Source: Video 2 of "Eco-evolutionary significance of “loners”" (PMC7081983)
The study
The authors plate starving cells of natural isolates of the social amoeba Dictyostelium discoideum on non-nutrient agar, let them develop, and study how the population divides between cells that join multicellular aggregates and cells that do not, comparing strains and agar concentrations.

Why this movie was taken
It is one of a set of time lapses of two strains on 2% or 3% agar. This one shows a clonal population of wild isolate NC85.2 on 3% agar. Cells were grown on bacteria, washed to remove the food, and plated evenly. There is no fluorescent marker; the images appear to be transmitted light, taken with a colour DSLR camera on an inverted microscope with a 4x objective. Single panel, one picture every 5 min, 288 frames. The clock at top right reads hours:minutes and starts at 00:05; at this interval the movie spans about 24 h, but the last clock reading is garbled. The white line along the top edge appears to be a progress bar. Scale bar 0.3 mm.

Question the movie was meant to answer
How does the cell layer change over time after starvation, and how are cells distributed across the field?

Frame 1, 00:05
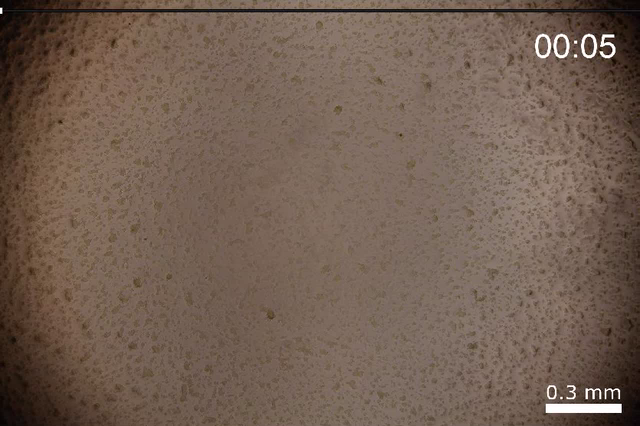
The system is a clonal lawn of *Dictyostelium discoideum* amoebae that have just lost their bacterial food, the trigger that ends solitary feeding and growth. In well-studied strains, starving cells stop dividing, sense their own density through secreted factors and, over several hours, switch on genes for cAMP signalling and cell adhesion. Some cells then release cAMP in pulses; neighbours detect it through the receptor cAR1, relay it outward and crawl toward its source. Streams build mounds, which become slugs or fruiting bodies of dead stalk cells and dormant spores. Some cells never join and stay behind as loners; if food returns, they can resume growth. The experiment asks how NC85.2 splits between these two fates on firm 3% agar, which may alter cell movement or the spread of signals.

At 00:05 the population is still pre-aggregative: single amoebae and small clumps a few cells across lie scattered over the whole field, with no streams, mounds or cleared territories. The clumps are probably cells left stuck together after washing and plating rather than early aggregates. The apparently sparser centre should not be read as lower density, since uneven lighting weakens cell contrast there. Nothing yet distinguishes future aggregators from loners.

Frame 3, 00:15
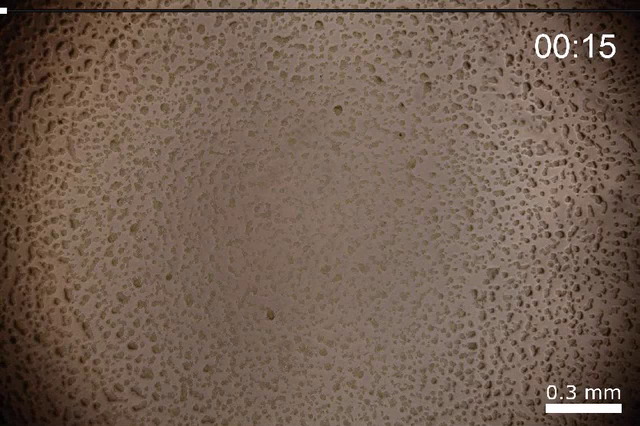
The cells are gathering into small local clumps, but this is probably not yet chemotactic aggregation. Between 00:05 and 00:15 many small neighbouring specks give way to fewer, larger, rounded or short elongated clusters, roughly 20 to 40 µm across, with clearer agar between them. This happens across the field with no common direction, and the largest clumps present at the start stay in place.

cAMP relay normally takes hours of starvation to develop, so ten minutes is too soon for it. More likely, the agar is absorbing the plating liquid, and the thinning film draws adjacent cells together by surface tension. Short-range crawling and adhesion already present on feeding cells may help hold them. A thinner film or a focus shift would also sharpen the outlines, exaggerating the growth in clump size. The earlier note's leftover-clump explanation therefore fits only some of them: many clumps seem to form on the agar. Joining one need not mark a cell as a future aggregator.

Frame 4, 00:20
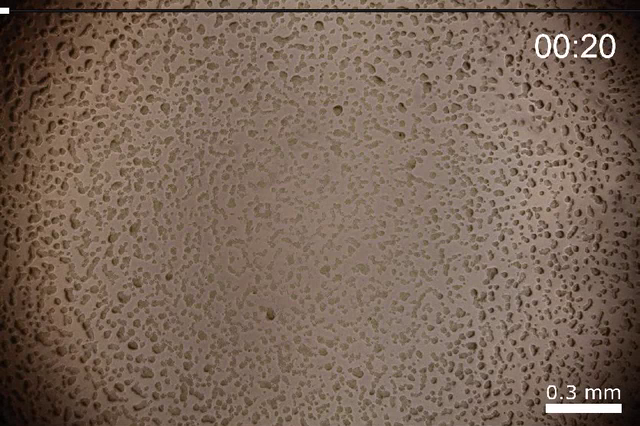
The cells are still joining into local clumps, if anything faster than before, and the population remains pre-aggregative. Close-up views of two parts of this field show loosely neighbouring cells pulled into compact groups between 00:15 and 00:20: separate objects fall by about a quarter and lone cells by nearly half, as clumps round up to about 30 µm. Many clumps keep their position, including a short row of three and several long, bent clusters toward the right side, so the cells in them are probably held by contact with each other and the agar. Toward the centre, faint specks resolve into distinct clumps and short chains; some of this is sharper contrast rather than new joining.

Such quick rounding-up over one cell length or two fits a draining liquid film squeezing neighbours together, with adhesion holding them; a blurred patch in the upper right shrinks but has not gone, so the film probably drains unevenly. Cell crawling could contribute. No clump draws in cells from a distance, and there is no shared direction or stream, so cAMP-guided aggregation is still not evident.

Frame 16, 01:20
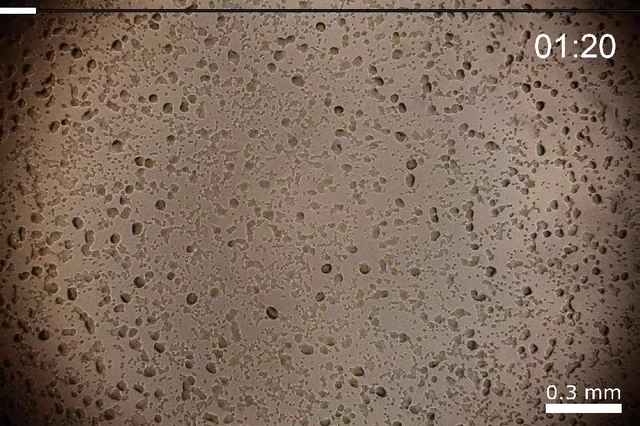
The cell layer is now doing two opposite things: some clumps fuse and round up, while others loosen and release cells. At 00:20 most clumps were similar in size. First, scattered clumps merge with neighbours and become darker, probably thicker, reaching about 40 to 50 µm. From about 00:50, specks near single-cell size (about 10 µm) appear between them, and by 01:20 they and ragged, loose groups fill much of the field. Many clumns of the first hour were therefore temporary.

Surface tension alone would not readily scatter cells, so crawling probably now matters, with amoebae gripping the agar as the film thins. Compact clumps may be those where cell-cell adhesion outweighs that grip; starving lab strains raise the adhesion protein DdCAD-1 early. Merging remains short-range, without streams, so cAMP-guided aggregation is still not evident. Released cells are not yet loners, since they could still join later.

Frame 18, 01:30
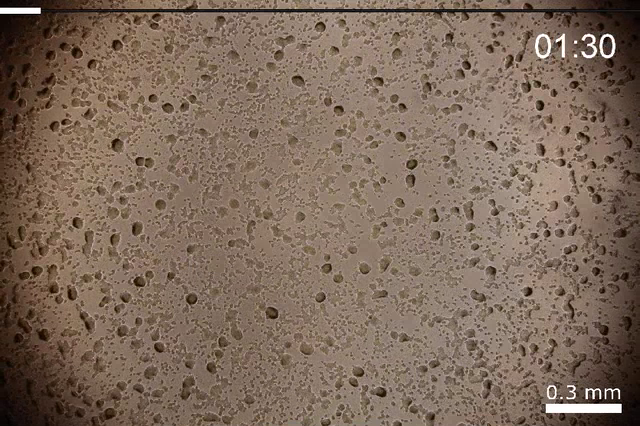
Dispersal now outweighs clumping: the amoebae are leaving their loose groups and spreading over the agar between the compact clumps. From 01:20 to 01:30, ragged groups break into smaller pieces and more specks near single-cell size appear, especially toward the right side, with no shared direction. This supports active crawling over film tension, which would draw cells together. Simple random motility could be enough. In lab strains, the secreted protein AprA also repels cells from crowded places, but nothing here tests that.

Most dark, rounded clumps hold their position, so cells within them remain bound together. A few turn paler in place while close neighbours stay dark, which suggests they are flattening onto the agar and may release cells next. Compactness therefore probably reflects a temporary balance between cell-cell adhesion and grip on the agar, not an early commitment to aggregate. Clumps draw in no streams of cells, so cAMP-guided aggregation is still not evident.

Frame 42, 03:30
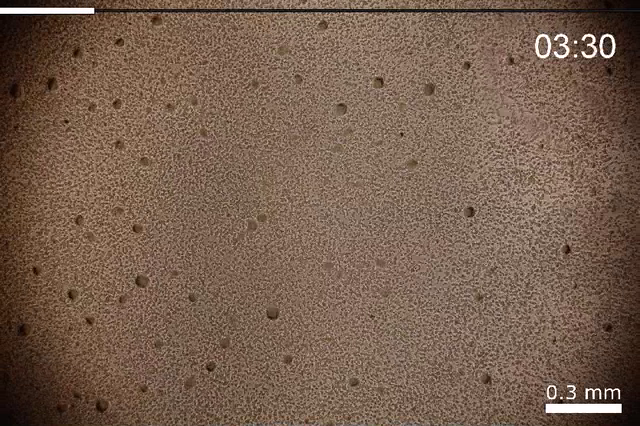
The amoebae have nearly finished dispersing, turning a clumped population into an almost continuous layer of separate or barely touching cells. Most of the clumps present at 01:30 flatten, pale and shed cells where they sit, while specks of near single-cell size fill the gaps. Most of this happens by about 02:30, with the right side lagging; afterwards the layer evens out and the leftover clumps shrink slowly. This supports the earlier view that compactness was temporary.

Active crawling, with grip on the agar overcoming cell-cell adhesion, probably drives the spreading. Random motility could produce this evenness, perhaps helped by mutual repulsion. A few dozen rounded clumps remain, some 40 to 50 µm across, probably because cells inside them lack contact with the agar and can leave only from the edge.

The remaining clumps gain no streams or cleared surroundings, so they are leftovers rather than aggregation centres. An even layer should suit cAMP relay between neighbours, but no signalling is visible yet and aggregators cannot be told from loners.

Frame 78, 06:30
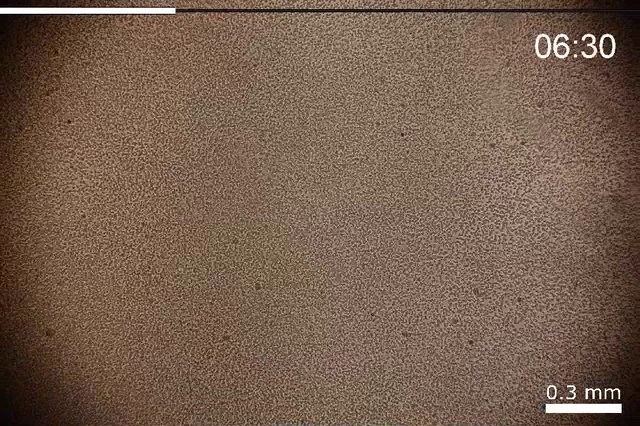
The amoebae finish dispersing and then hold as a nearly uniform layer, still without visible aggregation. Most of the rounded clumps left at 03:30 pale, shrink and sink into the layer by 04:00, and almost all are gone by 04:30. This is faster than the slow shrinkage described before, so cells were probably not held inside for long; whole clumps likely collapsed as their cells gained grip on the agar. Their loss confirms that they were not aggregation centres.

From about 05:00 the cells stay evenly spread, in a slightly finer texture, while a few small dark spots, about 15 to 25 µm, come and go. These are probably brief pile-ups of a few cells, since they gain no streams or cleared surroundings.

Lab strains often begin aggregating at around this time. The quiet layer may hide cells building up cAMP receptors and relay enzymes, but these images cannot show that. Future aggregators and loners still look alike.

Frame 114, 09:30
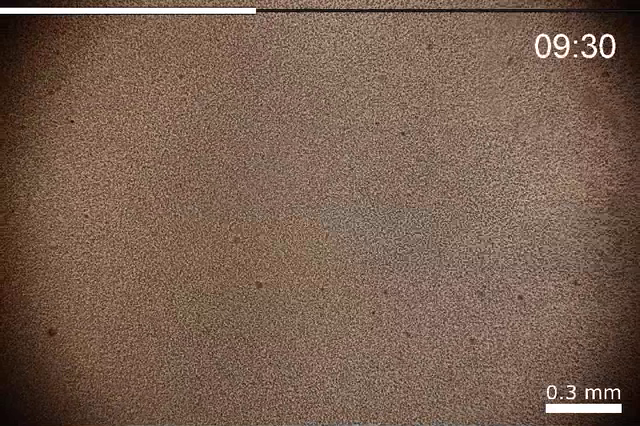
The amoebae remain a continuous pre-aggregative layer for three more hours, with no streams, mounds or cleared ground. The layer is steady rather than idle: in close-up views of two parts of this field, cells about 10 µm across keep changing places between successive frames, yet their density, size and spacing stay nearly constant, at about 500 to 550 cells in a patch 0.3 mm wide. This fits random crawling in a layer that has already evened out. Toward the right side, short chains and touching groups at 06:30 give way to slightly more even grains by 09:30, so cells there are probably still finishing their dispersal. Nothing shows that they shrink, although starving cells do consume their reserves.

Several small dark spots stay in place throughout while others fade or appear, so the earlier reading of them all as brief pile-ups was too broad: the lasting ones may be stuck cell remnants, debris or tight cell knots. None recruits its neighbours.

Lab strains have often begun streaming by now; one study puts it at about 7 h (PMC6592521). NC85.2 therefore looks slow here, whether from its own developmental timing or the firm agar. cAMP pulses, which typically recur every several minutes, could be present unseen; the broad shifts in tint are blocky compression effects, not signalling waves.

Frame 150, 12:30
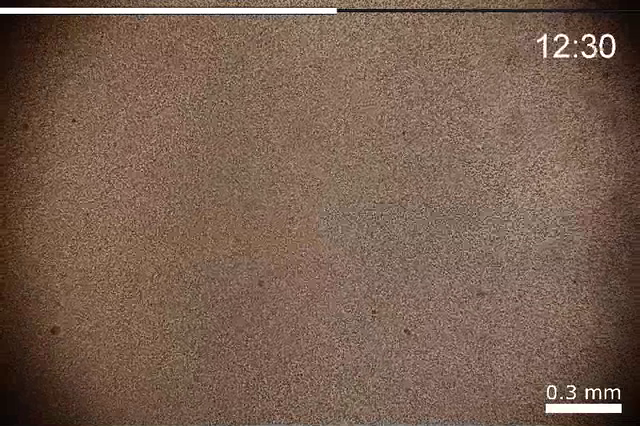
The amoebae spend another three hours as an even, pre-aggregative layer: no streams, mounds or cleared ground form by 12:30. In lab strains, streaming at about 7 h and mounds at about 10 h are typical (PMC6592521), so the delay in NC85.2 is now marked. In companion movies, the same strain on 2% agar is already streaming by 11:00, while another wild isolate, NC28.1, builds mounds on 3% agar by 09:30. So neither the strain nor the firm agar alone explains the wait; slow build-up of cAMP signalling in NC85.2, combined with hindered movement or signal spread on 3% agar, could. Each condition is a single dish.

The grain looks fainter by 12:30, but this is mostly video compression: close-up views of two parts of this field still show about 530 distinct cells in a patch 0.3 mm wide, as at 09:30, with no clear change in size. The cells are thus neither leaving nor gathering yet.

Several dark spots fade into the layer, probably as small pile-ups disperse, while a few persist without recruiting neighbours, consistent with debris or tight cell knots. With no aggregate yet to join, no cell can be called a loner.

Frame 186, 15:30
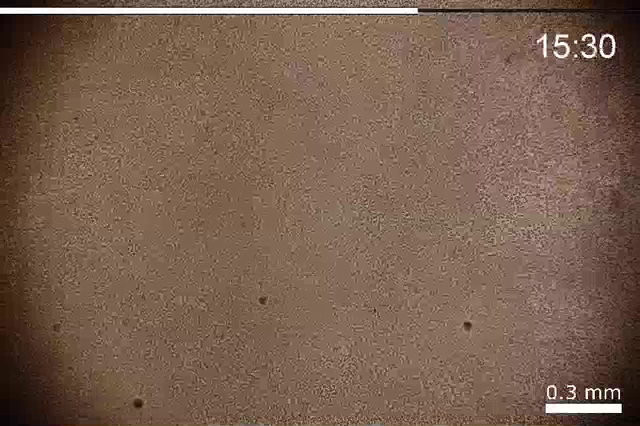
Aggregation is starting locally, hours late, while the layer elsewhere stays even. Three compact dark bodies, roughly 25 to 35 µm across, arise within the layer: the one nearest the lower left is faint at 14:30 and distinct by 14:50, the one nearer the right side is distinct by 15:00, and the lower-middle one darkens by 15:30. Once dark, they stay in place. Darkening this quickly fits cells piling up and thickening, perhaps a few dozen in each.

No streams are visible, but a close-up beside the lower-middle body shows that recruitment comes before them. From about 14:30 the neighbouring cells drift toward the body, at very roughly 0.5 µm/min, and by 15:30 those within about 0.2 mm have closed their gaps into an almost continuous sheet. Another close-up, in the central layer, shows no such drift. The cells near the body are therefore probably already responding to a cAMP source in or around it, though nothing here reports cAMP, and adhesion probably seals the sheet as they crowd together.

Patches of coarser and smoother grain on the right by 15:00 are compression effects. Most cells are still uncommitted, so loners cannot yet be identified.

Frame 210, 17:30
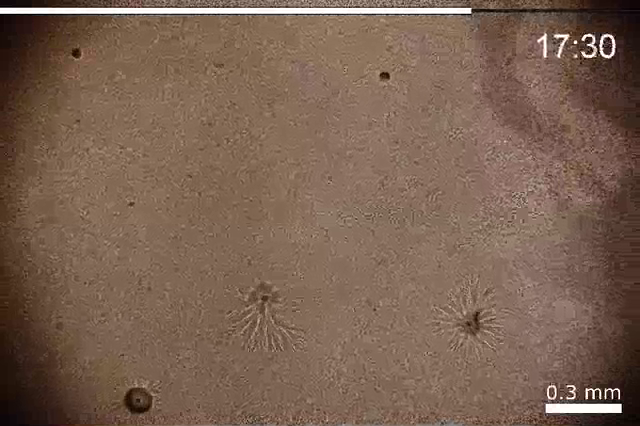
Aggregation is now plain: the three dark bodies from 15:30 become centres that collect the surrounding cells. The one nearest the lower left swells from 16:10 into a rounded mound, about 100 µm across by 16:50 and slightly wider by 17:30, with only a short fringe. The other two gain short streams by 16:30, which branch and reach about 0.15 to 0.2 mm by 17:30. One star is radial, the other mostly one-sided.

A close-up beside the left-hand star shows inward flow directly. The sheet seen at 15:30 splits into streams by about 16:10 to 16:30, with cells moving inward at roughly 0.4 to 0.8 µm/min, while ground farther out opens up. From about 16:50 to 17:15 these streams loosen into a sheet of rounded cells whose edge retreats inward, and they re-form by 17:30. The star is thus one-sided partly because its streams on this flank lapsed for a time. Cells probably crawl up relayed cAMP and adhere head to tail; the lapse may reflect an interruption in signalling, which this movie cannot show.

Two more dark bodies arise in the upper part by 16:50, still streamless. A dark curved band at the upper right stays put, unlike a travelling cAMP wave. Many cells remain between the centres and could still join.

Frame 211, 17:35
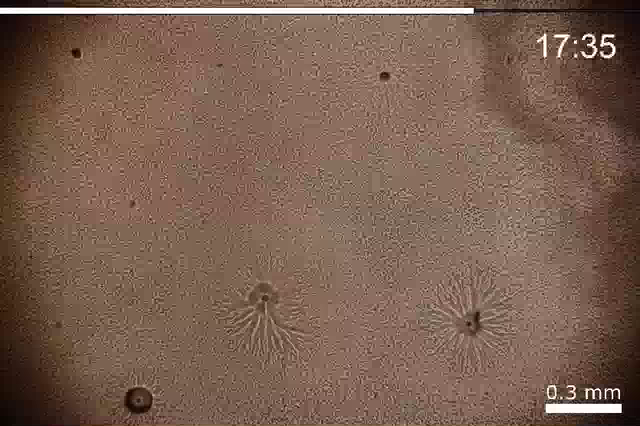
The two streaming centres are still recruiting, but five minutes bring little real change. Branches around the right-hand centre reach about 0.2 mm on nearly all sides, and the left-hand star keeps its longest streams on one side, with finer streaks around the rest. These look suddenly richer mainly because the whole picture sharpens at once, a video refresh, so most of the new detail was probably already there. A close-up beside the left-hand star supports this: the dense sheet keeps almost the same outer edge, and only its margin divides more clearly into short, finger-like streams pointing inward. Loose cells crowd just outside those tips while the ground farther away is already thinned, as expected if the centre is drawing cells from a limited surrounding zone.

Faint streaks below the dark body in the upper middle suggest that it too is beginning to recruit. The rounded mound barely changes.

The dark band at the upper right survives the refresh, so it is probably uneven lighting or condensation rather than compression.

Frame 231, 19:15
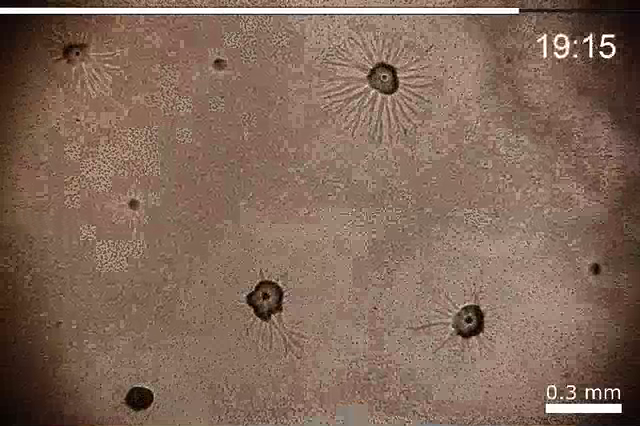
The two streaming centres complete the stream-to-mound step: their cores thicken and darken into mounds about 0.12 to 0.13 mm across, the left one mostly by 18:30 and the right one by about 18:50, while their streams thin out. A close-up beside the left mound shows why: streams and nearby cells move inward at about 2 µm/min, and the streams shorten from their outer ends between 18:30 and 19:05 as supply runs out.

Aggregation is staggered. The upper-middle centre radiates streams by 18:10, extends them to about 0.25 mm and becomes a mound between 19:00 and 19:15; the upper-left body starts streaming around 18:40. Smaller bodies elsewhere darken, one with a faint fringe by 19:15. Centres probably reach signalling competence at different times, each organising a limited territory. The lower-left mound loses its fringe, suggesting that its recruitment has ended.

Recruitment is incomplete even at the doorstep of a mound. In a patch 0.3 mm wide beside the left mound, about 530 cells before aggregation fall to about 210 by 19:15, so roughly 40% stay out as separate cells. In a central patch away from the mounds, most cells remain. The cells left beside the mound are the first plausible loners, though late centres could still recruit some.

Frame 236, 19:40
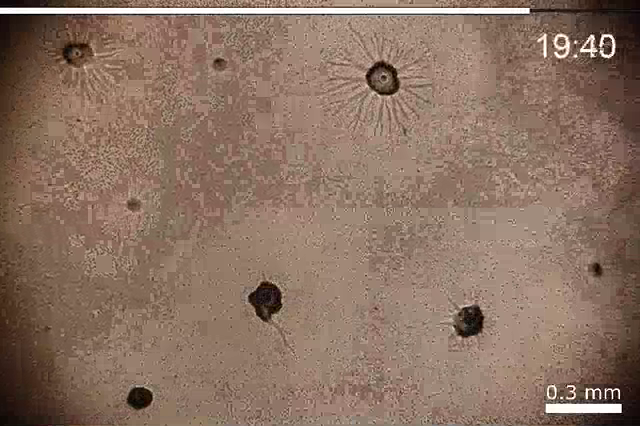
The two lower streaming centres finish collecting cells and probably begin shaping their mounds. Between 19:15 and 19:40 their streams shorten and disappear, leaving one long strand on the left mound and a short fringe on the right, while their paler centres fill in until both are dark throughout. With little widening, this fits cells piling upward, perhaps as a tip starts to form; in lab strains, tips form as prestalk cells sort to the top. A tip cannot be resolved from above, and the darkening could partly reflect a change in how the curved mound bends light.

The later centres lag behind. The upper-middle mound rounds up as its streams thin, the upper-left core enlarges into a ring-like mound while still fed by streams, and the small left-hand body widens its fringe. The lower-left mound barely changes.

Sparse separate specks remain around the two lower mounds even as their recruitment ends, strengthening the case that they are loners. Denser cells near the left-hand centre could still be recruited.

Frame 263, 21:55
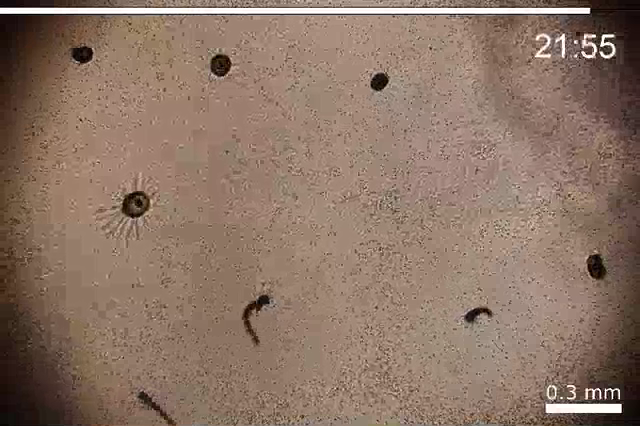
The earliest mounds pass from aggregation to morphogenesis, each turning into a finger-like slug, which supports the earlier guess that tips were forming. The lower-left mound leads: it narrows by 20:05, extends by 20:25 and then swings round, reaching at least 0.18 mm at 21:55. The two lower streaming mounds contract, extend between 20:45 and 21:10, and bend over by 21:55, the left one about 0.2 mm long. Their rear ends stay near the mound sites, so migration is not yet shown. In lab strains, a prestalk tip organises this elongation through cAMP signals and coordinated cell movement.

The later centres repeat the sequence. The two upper streaming mounds lose their streams and contract to about 70 to 80 µm across, perhaps partly by rising upward. The left-hand body draws in streams and becomes a ring-like mound, while smaller bodies at the top and right edge also thicken into mounds.

Separate specks persist around all these structures, including the slugs; those near finished territories are now strong loner candidates.

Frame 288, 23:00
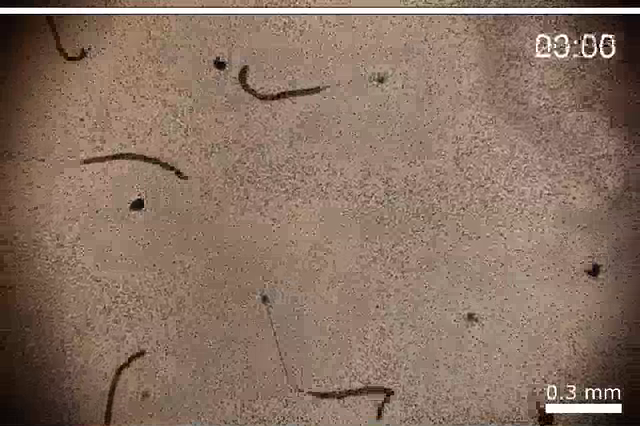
The multicellular phase becomes migratory: slugs leave their mound sites, which settles the earlier doubt. By the final frame (garbled clock, probably 24:00), the left streaming centre's slug has pulled away, leaving a small residue joined to it by a thin thread, probably collapsed slime sheath rather than stalk. The right one reaches the field's edge by about 23:10 and trails out over the next half hour, and the lower-left one leaves by about 23:00; both also leave residues. The upper-middle mound sends out a tip by 22:15 and becomes a slug at least 0.4 mm long. The upper-left mound follows, bending out a finger by 22:30 that stretches to over 0.2 mm and swings round. Other slugs enter from the left and, after 23:00, from the lower left, each advancing at about 0.3 mm/h. Slugs take different directions, so no shared cue is evident.

The left-hand mound loses most streams by 22:35, then it and the small mound near the top narrow to about 40 to 60 µm, probably rising upward. No fruiting body is identifiable.

Separate cells persist even around moving slugs. Beside the emptied left streaming site their number holds at about 210 in a patch 0.3 mm wide, unchanged since 19:15, so these are strong loners. The denser central-to-right layer forms no new centres; a patch at its left end keeps about 85% of its cells, which could still aggregate later.

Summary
Starving clonal amoebae can cooperate by relaying cAMP, crawling up its gradient and adhering into multicellular bodies. That mechanism comes from other work; this unlabelled movie shows only its outcome. NC85.2 cells first gather into local clumps (00:05 to about 01:20), probably through film tension and adhesion, then disperse, probably by crawling, into an almost even layer by 04:30. The layer stays without aggregates for about ten hours, long by lab-strain standards. Dark bodies arise from 14:30 to 15:30, and cells beside one already drift toward it, closing into a sheet before any stream forms. One body swells into a mound by 16:50, while two grow streams from 16:30 and become mounds by about 18:50. Later centres repeat this in staggered fashion, each collecting cells from a limited territory. The earliest mounds elongate into slugs from 20:20, and by the last frame (probably 24:00) several slugs are migrating. No fruiting body is identifiable. Separate cells persist between the structures, probably including loners, although cells in the denser remaining layer could still aggregate.

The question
The movie largely answers it. The time course is clear: clumps (01:30), an even layer (12:30), streams drawing in local cells (17:35), then separate slugs and late mounds among scattered cells (last frame). The final distribution is patchy: a few dense multicellular bodies, sparser ground where centres recruited, and a denser central-to-right layer without centres. Close-ups of the same field put numbers on two patches, each 0.3 mm wide. Beside a finished mound, about 530 cells fall to about 210 and then hold steady for nearly five hours, so roughly 40% stay out. In a central patch without a centre, about 85% remain. Crowded cells are undercounted, so these shares are upper estimates. For comparison, up to 15% of a lab strain's cells stayed out in one study (PMC4184345). The fraction for the whole field is not known, because slugs enter and leave and late recruitment may continue. One strain on one agar cannot show effects of strain or agar concentration; in a companion movie the same strain on 2% agar streams by 11:00, hours earlier.

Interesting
1. Clumps form and then dissolve hours before aggregation. This could reflect grip on the agar overtaking cell-cell adhesion as the liquid film drains. The sequence is certain, the cause is not. Varying film depth and blocking adhesion, while tracking sparsely labelled cells, would test it.

2. Clonal neighbours aggregate hours apart and by different routes: the lower-left mound forms with only a short fringe, while others build long streams, and on one flank the streams loosen and re-form within about an hour. Centres may differ in local density or in when signalling matures. I am confident of the difference, not the reason. A cAMP reporter combined with density maps could separate these.

3. Slugs leave small residues at former mound sites, one joined to its slug by a thin thread. These may hold cells that joined but were left behind, a non-slug group distinct from loners, or just collapsed slime sheath. I am fairly sure of the residues, unsure of their content. Viability staining, cellulose staining and adding bacteria would show whether they contain living cells able to regrow.

